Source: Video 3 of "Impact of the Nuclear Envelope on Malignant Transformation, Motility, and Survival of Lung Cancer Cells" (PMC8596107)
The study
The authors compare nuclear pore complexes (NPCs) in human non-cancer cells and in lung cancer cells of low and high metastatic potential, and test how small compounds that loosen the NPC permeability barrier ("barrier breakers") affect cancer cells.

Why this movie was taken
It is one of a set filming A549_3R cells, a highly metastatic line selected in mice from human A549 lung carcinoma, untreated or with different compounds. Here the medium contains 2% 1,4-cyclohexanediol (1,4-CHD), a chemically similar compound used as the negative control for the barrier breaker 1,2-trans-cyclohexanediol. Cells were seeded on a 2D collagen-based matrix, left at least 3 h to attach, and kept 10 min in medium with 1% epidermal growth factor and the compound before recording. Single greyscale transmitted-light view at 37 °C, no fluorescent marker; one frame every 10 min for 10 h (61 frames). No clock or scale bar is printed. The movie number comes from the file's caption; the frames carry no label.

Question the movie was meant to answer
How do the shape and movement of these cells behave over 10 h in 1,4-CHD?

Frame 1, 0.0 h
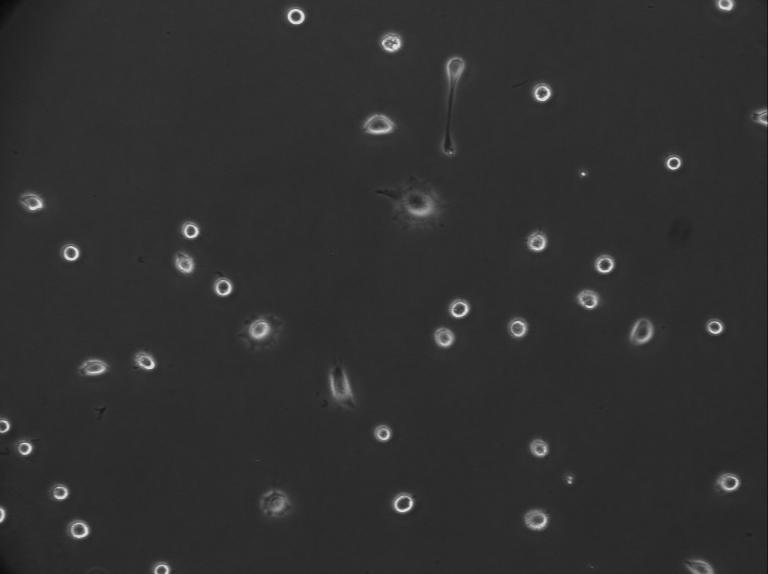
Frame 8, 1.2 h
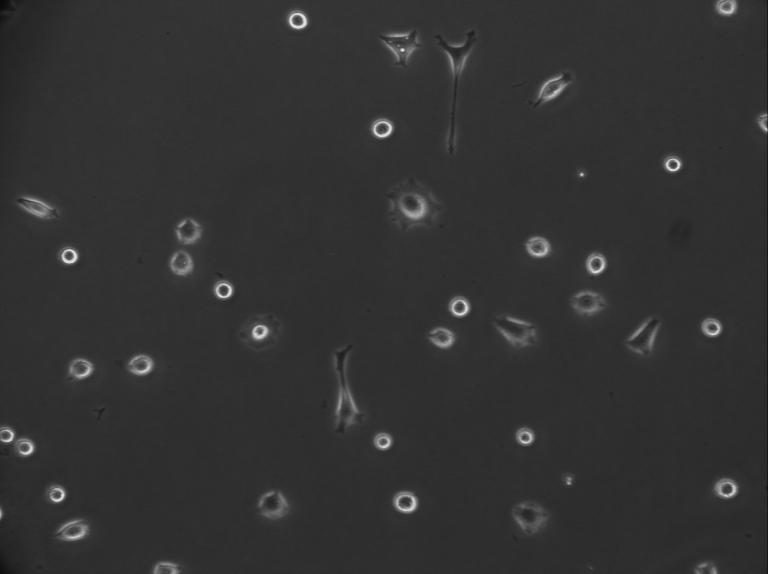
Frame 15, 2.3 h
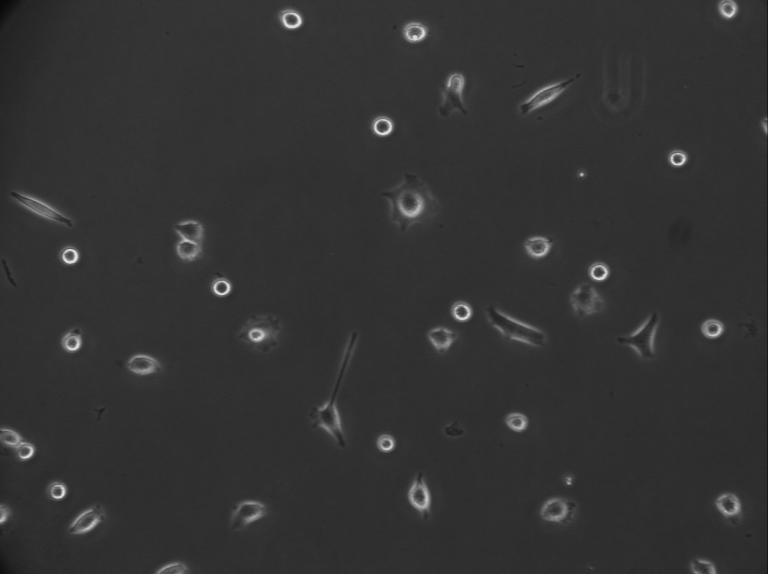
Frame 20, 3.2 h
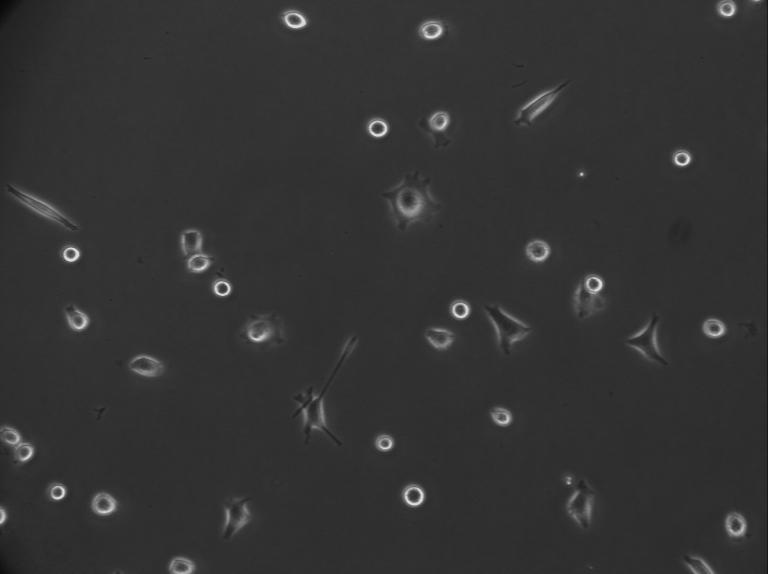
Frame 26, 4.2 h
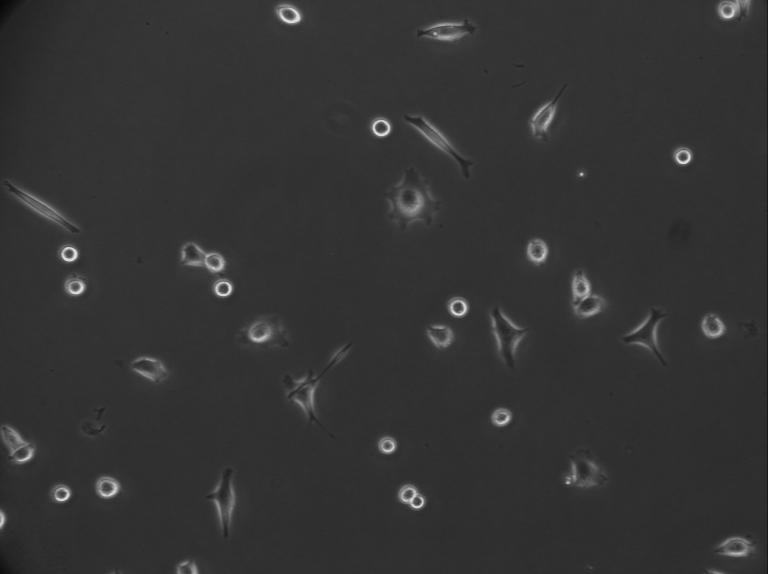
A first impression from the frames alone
A cell that stays compact makes one of the longest journeys in the field, in two bouts, then parks. Seen: the cell stays ring-like to slightly oval. It moves steadily toward the middle of the field from 0 to about 3.2 h, nearly pauses until about 4.5 h, moves on the same general heading until about 6.2 h, then stays within a fraction of its width to 10 h. By eye the net path is about four round-cell widths, more than most spindles cover, and the notes do not follow it. Debris and several round cells stay put, so drift is unlikely. Inference: a persistent low-adhesion or amoeboid-like mode with an on/off switch. If so, round shape should not be read as immobile, and shape and motility scores separate in 1,4-CHD.

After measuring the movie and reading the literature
A compact cancer cell crawls far, then stops
In the control compound 1,4-CHD, one of six compact lung cancer cells followed for four hours or more was confirmed to travel about three and a half cell widths in two directed bouts without flattening, probably by ordinary crawling, while most of the others stayed near their place.

What cannot be tested comes first. Adhesion, blebs and contractility are not visible, so 'amoeboid' and 'low-adhesion' remain guesses. The on/off switch was tested and not established: p=0.04 against a persistent random walk for a cell picked by eye, with two of three other travellers showing no excess.

The observation itself is real, for one cell. It is followed through all 61 frames. It starts right of centre, moves up and left for 3.5 h, nearly stops for an hour, moves left for 1.7 h, then stays within 8.5 px of one place. Net travel is 81 px, about 3.4 of its widths. The bouts run at 2.5 and 4.4 px per frame, both nearly straight, with headings about 45 degrees apart. During travel its axis ratio stays at or above 0.76 and it never spreads broadly. Stage drift is far too small, and the still compact cells do not share its motion. It ranks third in net path among 14 complete tracks, with many fast cells lost before the end.

Up close the cell is not a featureless ring. In travelling frames it is slightly oval with a dim notch on its forward side. The dim side points along travel in both bouts and not when parked, beyond time-shifted controls. I infer a small crawling front. The still-cell control had only two moving frames, and area did not change with speed, so the inference is moderate.

It is not typical. Of six long compact tracks here, four stay within 25 px and one other long one is unchecked. Rounder segments are slower in five of the six movies. One compact traveller appears in 1,2,3-HT, none in the untreated movie, where only one long compact track exists. In the three barrier-breaker movies none of at least 21 moves 9 px, but non-compact segments there are nearly still too. So round shape alone does not force immobility in the two control compounds; nothing wider is shown, with one field per condition.

The paper reports only population means of distance, velocity and structure index; its Fig. 5 shows this field at 10 h. Rounded, weakly adherent, motile lung cancer cells in 2D are known from selected H460 cells (PMC1501041). What remains new is this case in A549_3R. The next step is to track all compact cells in replicate films at higher magnification with an adhesion marker.

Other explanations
1) Low-adhesion or bleb-driven amoeboid mode: about 20%. For: compact, no broad lamella, no area change with speed. Against: no bleb is resolved, there are no adhesion data, and a polarised front also fits crawling.
2) Passive rolling or flow of a loose cell: about 5%. For: round, bright, reversals while parked. Against: neighbours do not move with it, straight runs of 1.7-3.5 h, oriented asymmetry.
3) Stage drift, identity swap or frame artefact: under 2%. Against: checks.
4) Pre- or post-mitotic rounding: about 3%. Against: no division seen in 10 h.
Separate question, on/off switch or persistent-random-walk fluctuation: cannot tell. Window-speed variation exceeds a fitted walk at p=0.04 in this hand-picked cell, uncorrected. Of 3 other travellers, 2 do not exceed it (p=0.31, 0.77); 1 does (under 0.01), but it elongates when it leaves.

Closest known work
Nearest: PMC1501041 (passages opened). Selected H460 lung cancer cells (KINE) look rounded, adhere less, lack focal adhesions at the leading edge but have small focal complexes in ruffling lamellipodia, and migrate about 30% faster in 2D. Same: round, motile lung cancer cells in 2D. Differs: another line, selected population, 1 h movies, more turning. Left as new: only a case in A549_3R under 1,4-CHD, with two straight bouts and a stop.
PMC7202897 (passages opened): a section heading states that ECM-driven 2D migration does not correlate with cell shape in breast cancer cells; its abstract, in contrast, says elongation and irregularity predicted the magnitude of ECM-driven 2D migration. Differs: fixed-cell shape, other cells.
PMC4131915 (passages opened): fibrosarcoma lines rounded on collagen; the mesenchymal line migrates faster on 2D surfaces, opposite in direction.
PMC5647329 (search opening only): T cells alternate confined and almost straight migration, with ROCK needed. Differs: T cells in lung tissue.
PMC8596107 (source, opened): population means only.

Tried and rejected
Simple tracking of fixed debris was captured by passing cells; only uncrossed frames were used. Full ranking by net path is incomplete: only 14 S3 tracks were complete and non-edge. The compact S3 track of 76.9 px in 25 frames was not checked by eye and supports no claim. 'Shape and speed separate' rejected as a general rule: in S3 1-h windows speed falls with roundness (rho -0.37); compact median 0.67 px/frame against 1.23, and 15% against 36% reach 2 px/frame. The same direction holds in S1 (-0.49), S2 (-0.26), S4 (-0.45) and S6 (-0.42); only S5 shows none (-0.04). Windows from one cell are not independent, so these p values are too small. Physical units rejected, as the scale is doubtful. The 122-frame S5 and S6 files are the same 61 frames twice (correlation 1.0); only the first pass was used. An on/off switch was tested against a persistent random walk and not established.

